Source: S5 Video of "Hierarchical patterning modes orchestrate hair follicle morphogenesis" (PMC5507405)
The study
The authors culture pieces of embryonic mouse back skin, raise or block signalling pathways (including FGF, BMP, WNT and TGFβ), and follow gene expression in the epidermis and the arrangement and movement of cells in the dermis.

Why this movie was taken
It follows dermal cells while the whole explant is exposed to high FGF and low BMP signalling, labelled FGFHiBMPLo in the frames. An E13.5 dorsal skin explant, taken at a stage before hair patterning, is cultured with FGF9 (1 μg/ml) and the BMP receptor inhibitor LDN193189 (10 μM). It carries the TCF/Lef::H2B-GFP reporter (green), which at this stage marks nuclei of dermal mesenchymal cells. Single panel, confocal time-lapse; untreated skin was filmed separately. The printed clock runs from 00:00 to 39:10 hours over 236 frames, which works out at about 10 min per frame. A scale bar is drawn, but its length is not stated for this movie.

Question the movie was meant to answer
How do the positions, density and movements of the labelled dermal cells behave over time under this treatment?

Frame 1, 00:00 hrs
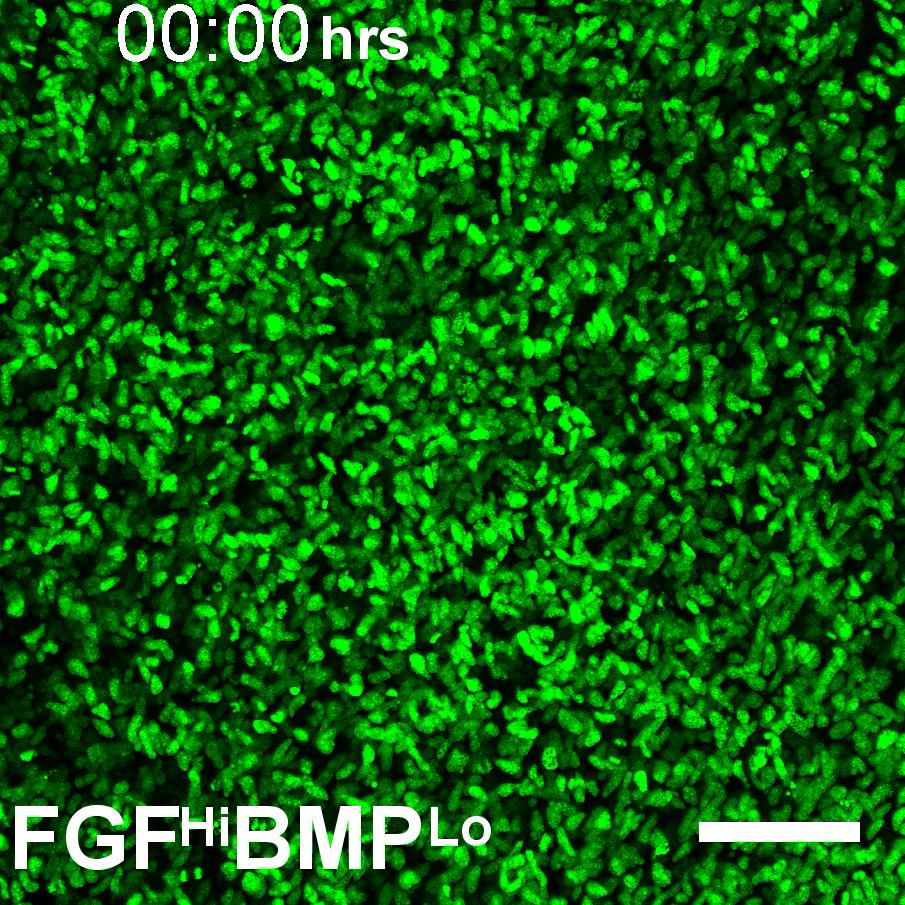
This is embryonic back-skin dermis just before hair patterning: a loose mesenchyme of fibroblast-like cells beneath a thin epidermis. In normal development, the epidermis lays down a spaced pattern of placodes through interacting WNT, FGF and BMP signals. FGF from the placodes, notably FGF20, then draws dermal cells together into condensates, the future dermal papillae. Here FGF9 bathes the whole explant while LDN193189 blocks BMP receptors, so dermal cells should receive a pro-condensation stimulus everywhere, without localised placode cues. The test is whether they stay dispersed, move at random, or organise themselves into clusters.

At the start the dermis is unpatterned. Reporter-positive nuclei fill the field at high, roughly even density, with only narrow unlabelled gaps and no regularly spaced aggregates. Many nuclei are elongated and point in varied directions, as expected of mesenchymal cells without a shared focus. Small tight groups and a dimmer patch are probably chance unevenness or differences in depth. Nuclear brightness varies from cell to cell; TCF/Lef::H2B-GFP reports WNT/β-catenin transcription, but H2B-GFP is long-lived, so some of the variation may reflect past activity or dilution by division. A single frame cannot show whether the cells are moving.

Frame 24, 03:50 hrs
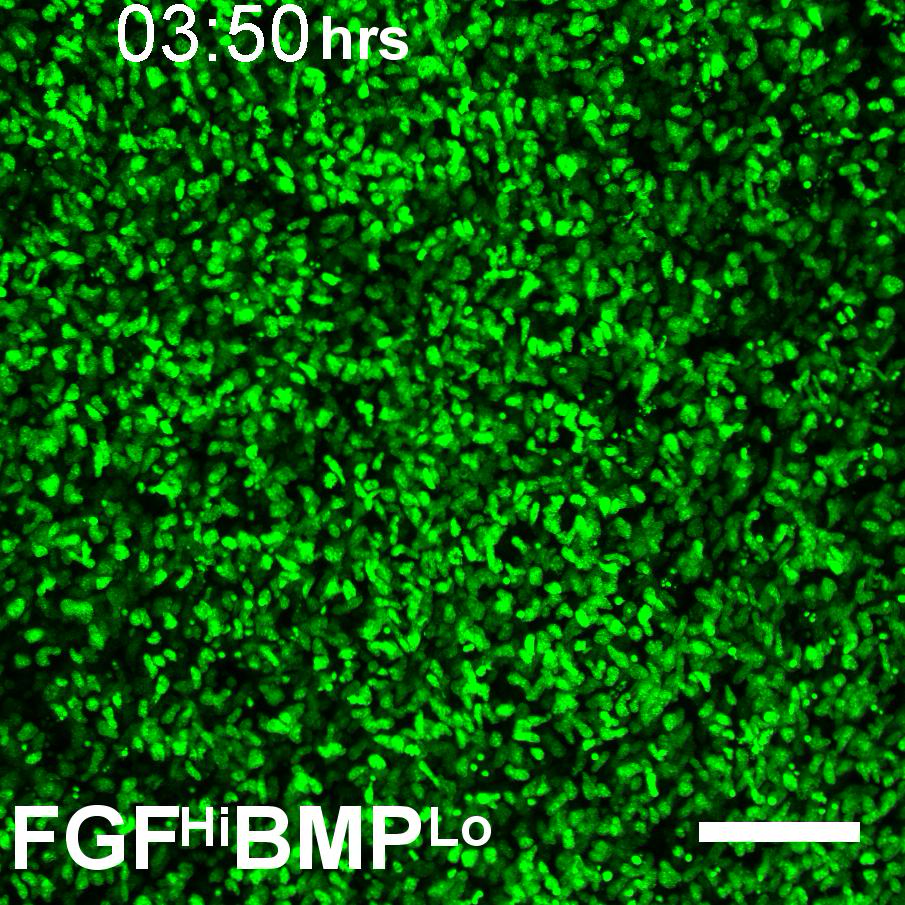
Over these first hours the dermal cells rearrange locally but have not begun to condense. Neighbouring nuclei shift relative to one another, and some of the tight groups present at the start lose their shape by about two hours. This supports reading them as chance groupings, although cells leaving the focal plane could add to the change. The gaps between nuclei become slightly wider, but the nuclei keep almost the same elongation as at the start, so the cells have not visibly taken on a new shape. No regular foci have emerged, so any response to FGF9 and BMP blockade is not yet a pattern.

Some cells are dividing: one near the middle of the explant condenses its chromosomes at 02:00, lines them up by 02:20 and separates them at 02:30. Proliferation is therefore part of this dermis and can also shuffle neighbours.

Small, round, bright bodies, much smaller than a nucleus, become roughly twice as common by 03:50, often in little groups. They are probably condensed chromatin fragments from dying cells. Dissection, imaging or the drug treatment could be responsible, and this movie alone cannot separate them. Most cells keep intact nuclei.

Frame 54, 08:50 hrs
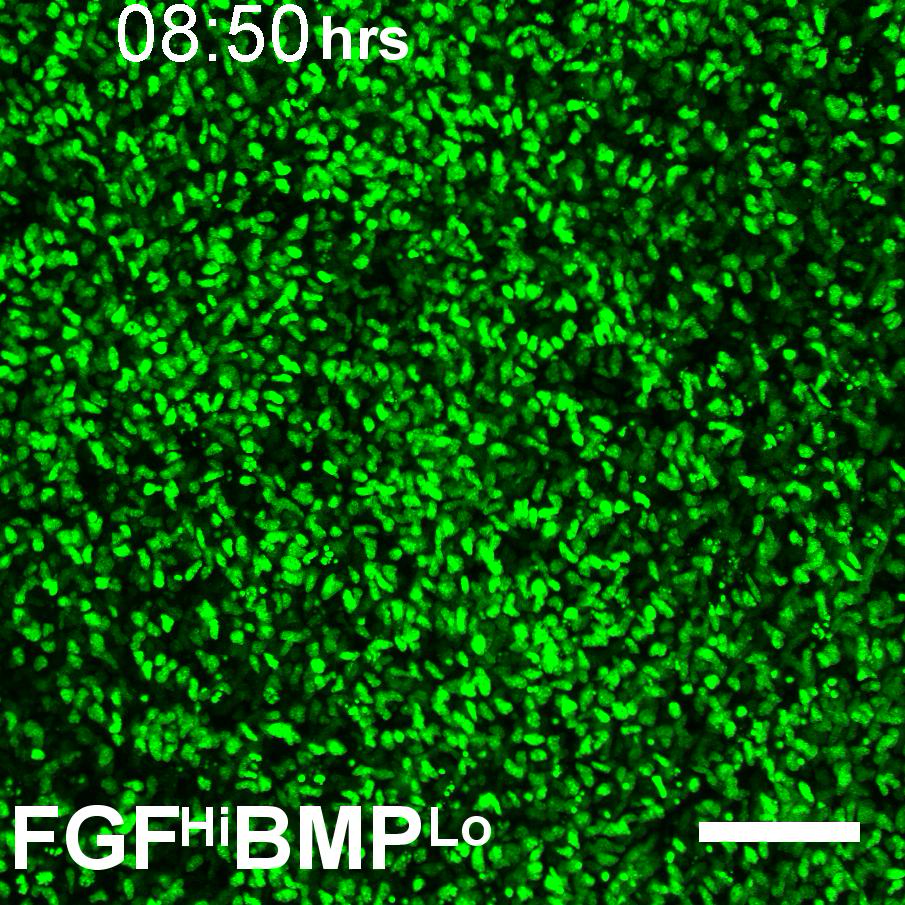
The dermal cells keep changing neighbours over these five hours without building an organised pattern. Nuclei shift and reorient, and the small gaps between them open and close. Labelled cells still occupy the whole field at high, uneven density. Nuclei that can be followed for an hour end up typically about 2 µm away (reading the scale bar as 100 µm, its length in the untreated movie). Their mean squared displacement grows in proportion to time, and there is no net drift toward the central sites. That is wandering without a shared direction. A few denser knots are present by 08:50, one of them also discernible at 08:00, but they are small, irregular and have no clear cell-free surround. They could be chance crowding or the earliest attraction between cells; only persistence and growth would tell.

FGF exposure with BMP blockade has therefore not produced rapid condensation. A lag would make sense if cells must first change gene expression, adhesion or their own attractant signals, but that is a guess. Clusters of probable apoptotic fragments appear and disperse without accumulating steadily, so death remains scattered and some debris is probably cleared or moves out of focus.

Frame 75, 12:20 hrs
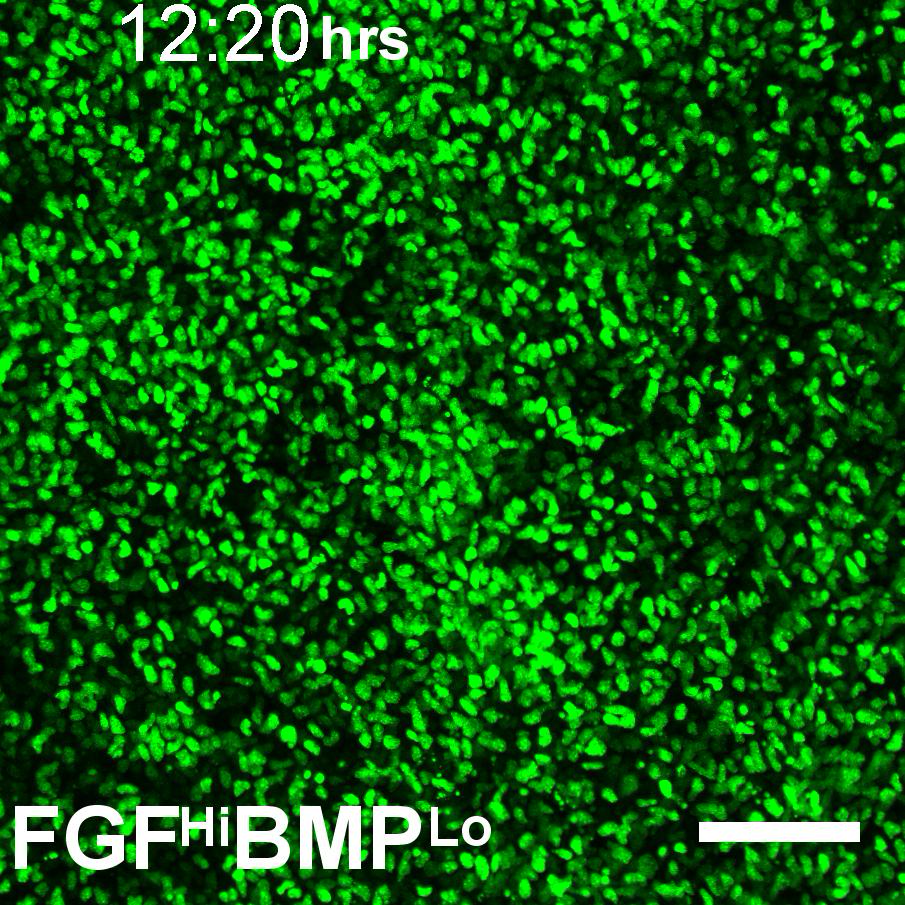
The dermal cells are beginning to gather at a few sites. The denser knot near the middle of the explant persists from 08:50, so chance crowding now looks less likely there. By about 10:40 its nuclei sit in a broader crowd, and a second crowd has built up beside it, its centre about 120 µm away; both are still present at 12:20. They grow gradually over hours, with ragged edges that merge into the surrounding mesenchyme, and the gaps beside them have not cleared. Elsewhere the cells remain largely dispersed.

Nuclei in these crowds overlap, with a hazier signal between them, which suggests stacking in depth. Much of the early change is brightness: nuclei at the two sites become nearly 10% brighter while their number in the plane hardly rises, and the surrounding cells show no net movement toward the pair yet. Stacking, or stronger WNT/β-catenin reporter activity, would explain this better than large-scale recruitment; local division could add a little. Because FGF9 and LDN193189 were supplied throughout, the uneven response suggests that cells amplify small density differences, perhaps through a secreted attractant such as TGFβ. A residual epidermal cue cannot be excluded.

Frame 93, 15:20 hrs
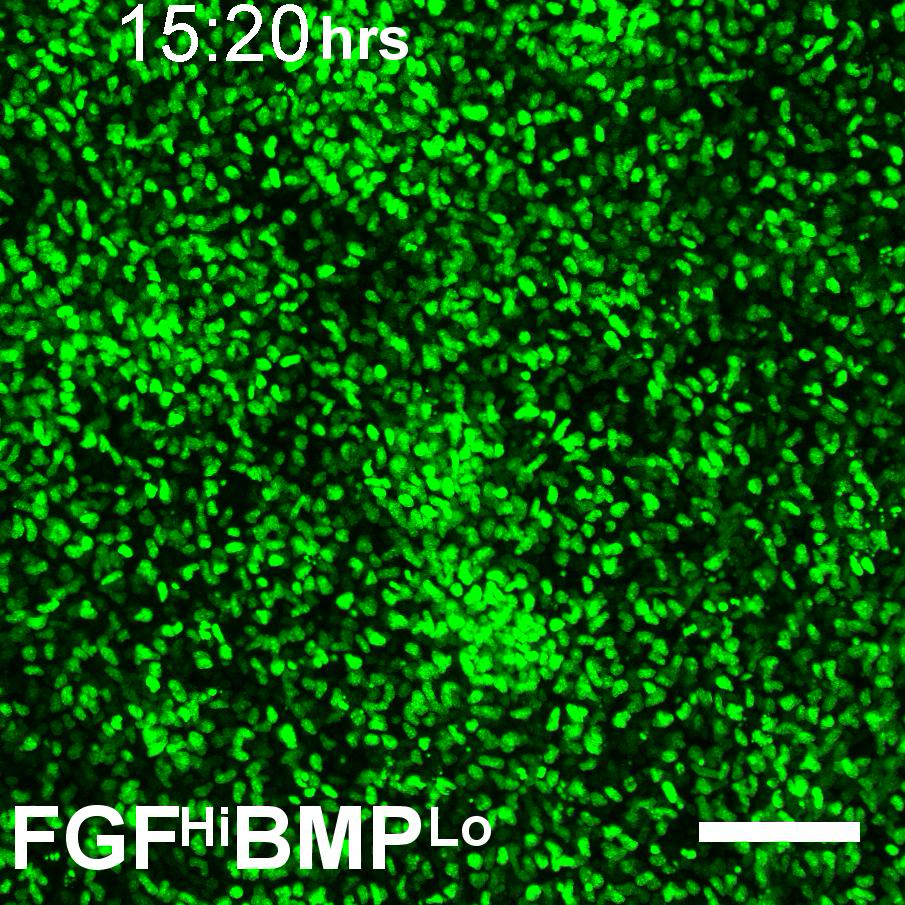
The dermal cells are now condensing: the two neighbouring central crowds persist and sharpen over these three hours. The lower one changes most, turning from a ragged, elongated crowd into a compact, rounded mass of closely packed nuclei by about 14:50. The upper one stays looser, and a bridge of cells still joins them. The two centres also draw nearer, from about 117 to 103 µm. Broader gatherings strengthen toward the left side and the upper part of the explant, so this is not a single local accident, although their spacing is irregular.

Nuclei within the pair become about a fifth to a quarter more numerous, and the cells around it now drift inward at roughly 0.5 µm/h on average, as do those around the left and upper gatherings. This drift is slow beside each cell's own wandering, so cells arrive by a weak bias rather than by marching in. It makes recruitment a real contributor, beyond division or brighter reporter expression alone, while the nearby mesenchyme has hardly thinned yet. Such a bias fits self-reinforcing aggregation, in which denser groups attract more cells. In other work on skin under high FGF and low BMP, the mesenchyme patterns itself without apparent epithelial involvement, and TGFβ acts as its attractant (PMC8580425); this movie tests neither.

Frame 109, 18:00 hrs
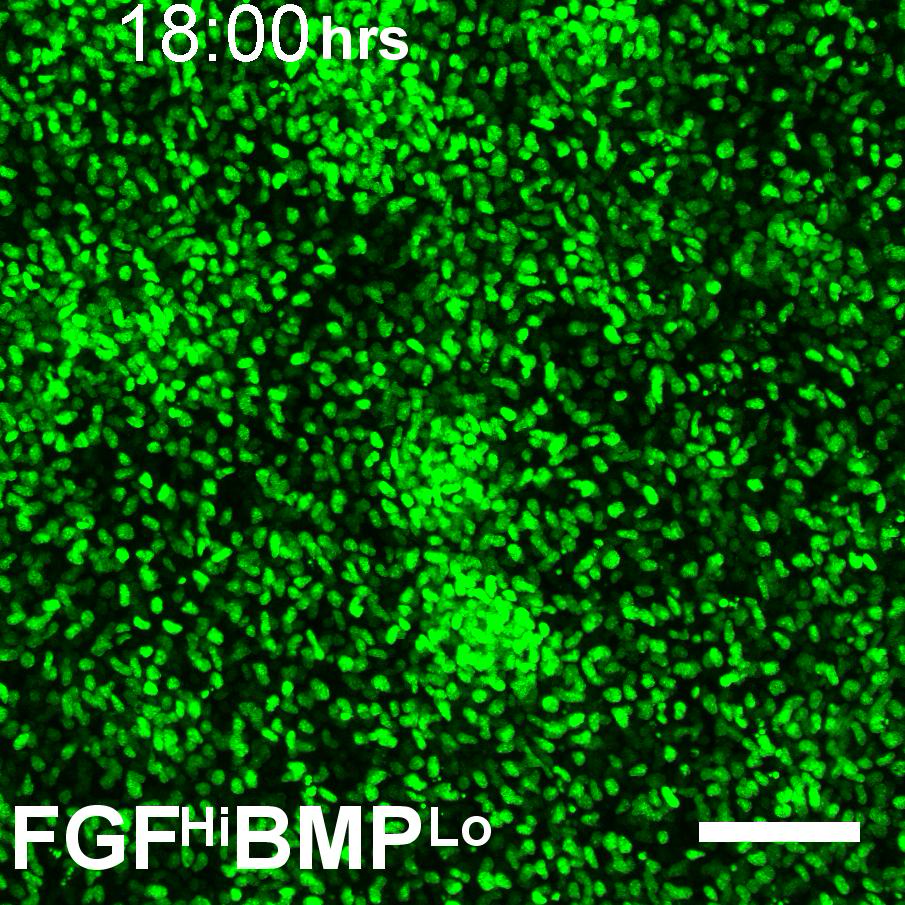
The dermal cells are resolving their crowds into separate condensates. The upper central group, loose at 15:20, has rounded up by about 17:10, while the lower one packs so tightly that its nuclei overlap. The bridge between them thins to a sparser strip by 18:00, as if its cells had been drawn to one side or the other. That is what competition between two attracting centres would produce, although contraction of each group through stronger cell adhesion would look similar. Some elongated nuclei curve along the flank of the upper group, suggesting cells aligning around it.

Not every gathering wins. A small knot in the lower left loosens, while a new small one appears in the upper right by about 17:30. The broad left and upper gatherings persist without compacting as much, and the mesenchyme between the left, upper and central groups is thinner. Such asynchronous gain and loss fits self-organisation better than a fixed prepattern, but does not exclude one.

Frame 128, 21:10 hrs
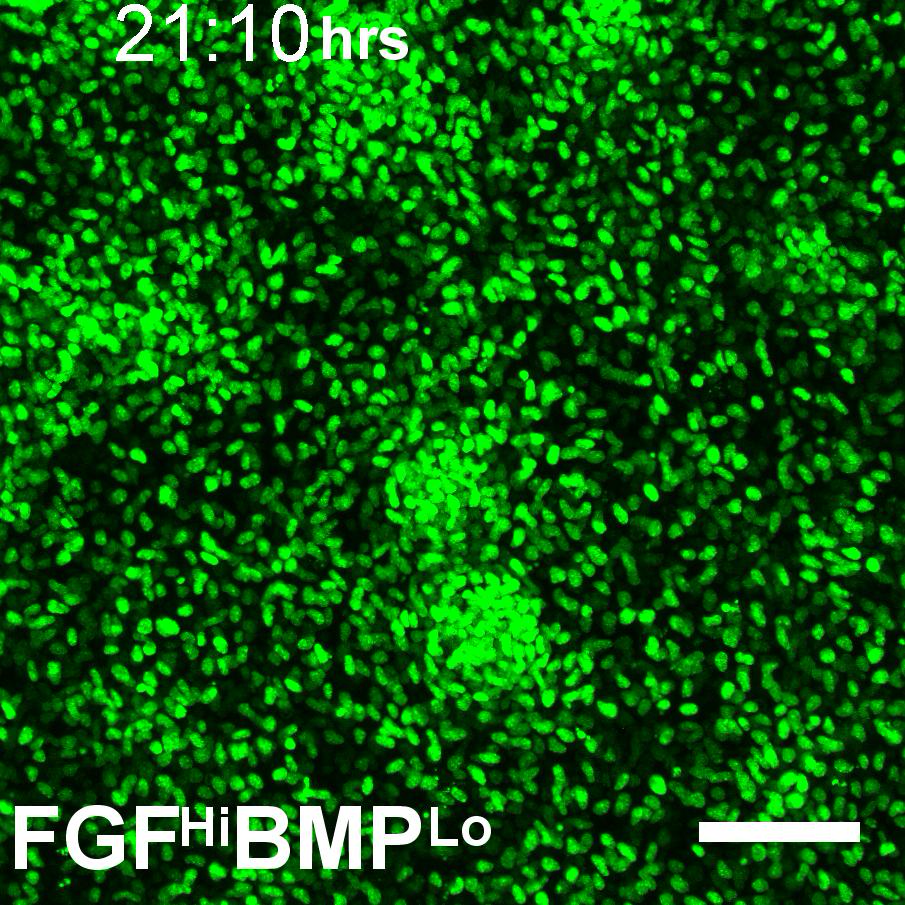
The dermal cells are consolidating the central condensates while other sites still recruit. The lower central group, still drawn out obliquely at 18:00, gradually becomes a rounder, densely packed mass with a clearer edge by 20:40-21:10. A cluster rounds up like this when its cells hold each other more strongly than they hold the surrounding mesenchyme, so rising cohesion probably now adds to attraction. Some nuclei along its rim lie parallel to the edge, which could mean cells wrapping around it or being squeezed there.

The upper central group stays compact and gains signal about as much as the lower one. The pair have not fused and neither eliminates the other. Dimmer nuclei still occupy the strip between them, but their centres edge closer, from about 96 to 91 µm, and cells around them keep drifting inward at about 1 µm/h. Two attracting groups would behave this way, whereas winner-takes-all competition would not. At the upper margin another gathering tightens, the broad left one strengthens without compacting, the small upper-right knot grows markedly, and a loose crowd begins to build in the lower right. Many cells between groups are still dispersed, with variously oriented nuclei, so uniform FGF with BMP blockade has not gathered the whole dermis.

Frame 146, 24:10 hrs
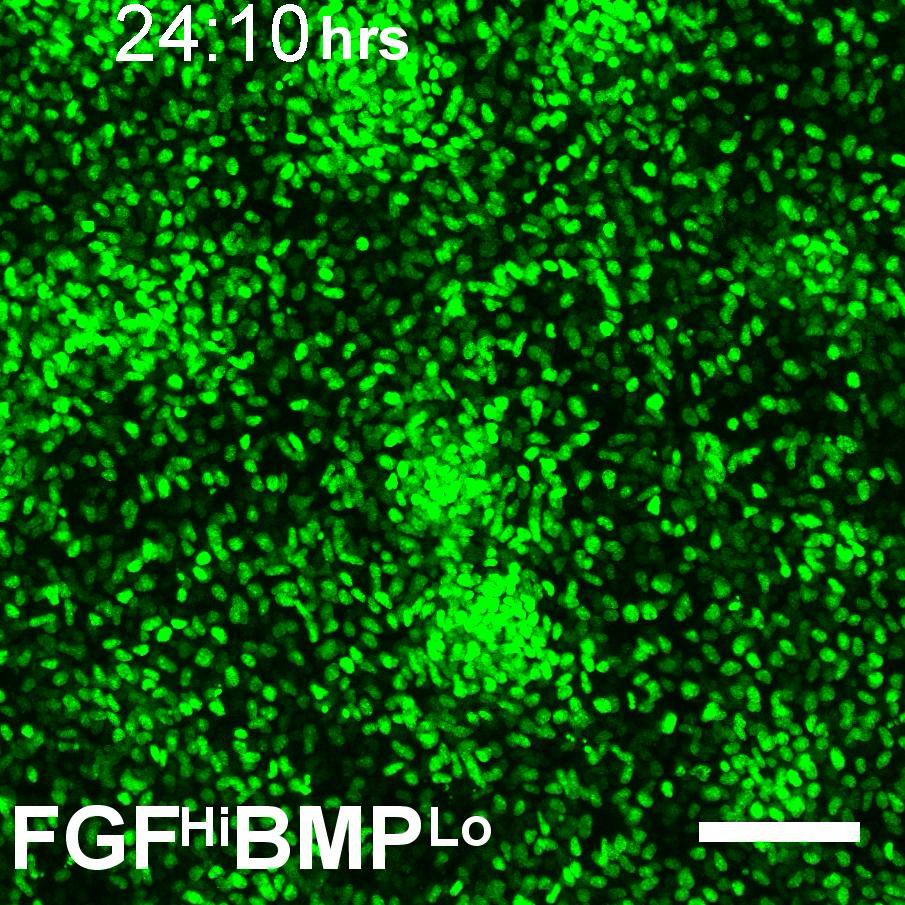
The dermal cells hold the central pair of condensates compact while bringing them slowly together. The lower group keeps its size, its nuclei overlapping, but its centre creeps toward the upper one, so that they now lie about 86 µm apart. The upper one fluctuates in outline but ends with a tight core. They still do not fuse, yet the strip between them, which stayed sparse until about 22:00-23:00, begins to fill and forms a narrow neck of hazy, overlapping cells by 24:10. Cells caught between two attracting groups could build such a bridge, as could cells adhering to both. The shifting nuclei outside the pair suggest cohesive clusters in a still-mobile mesenchyme.

In the lower right, the loose crowd gathers further into a rounder cluster. The two upper-margin gatherings strengthen slightly, and the left one gains cells but stays broad.

Between the upper gatherings and the central pair, cells line up from about 22:10 into a curved row, still present at 24:10, and elongated nuclei lie parallel beside the upper central condensate. Cells pulling on shared matrix could align this way, as could cells following one another; neither matrix nor tension is visible here.

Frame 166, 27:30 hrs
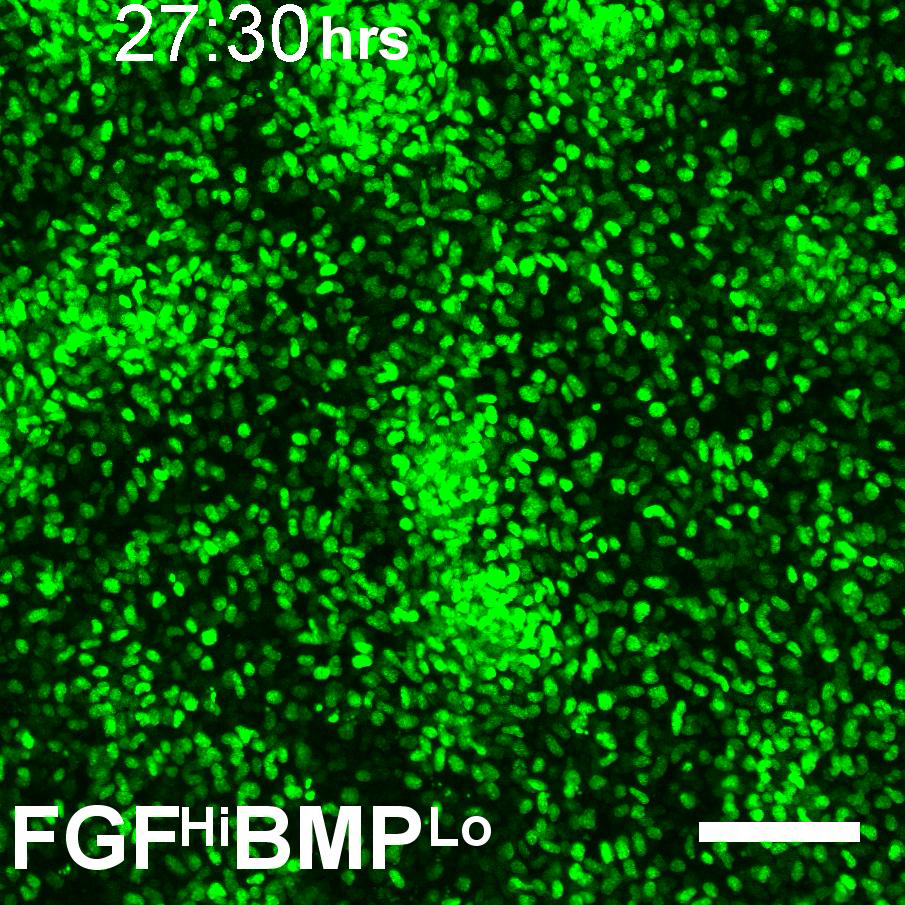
The dermal cells strengthen the bridge between the two central condensates. The upper one lengthens toward its neighbour from about 26:20, and by 27:00-27:30 nuclei fill much of the strip between them. The lower one loses its round outline and becomes oblique again, its densest part shifted slightly toward the upper one. Two cohesive groups this close could merge by attraction or by cells adhering across the neck, but both cores remain distinct, so this is bridging rather than fusion.

Elsewhere the condensates are unequal in stability. The left and upper-margin gatherings persist, the left one still broad, while the lower-right cluster and the small upper-right knot loosen a little, each losing less than a tenth of its signal. Such small changes could reflect cells lost to other sites or a shift in depth; neither group is dissolving. The curved row of cells becomes patchier but is still recognisable, so that alignment lasts for hours without becoming a condensate.

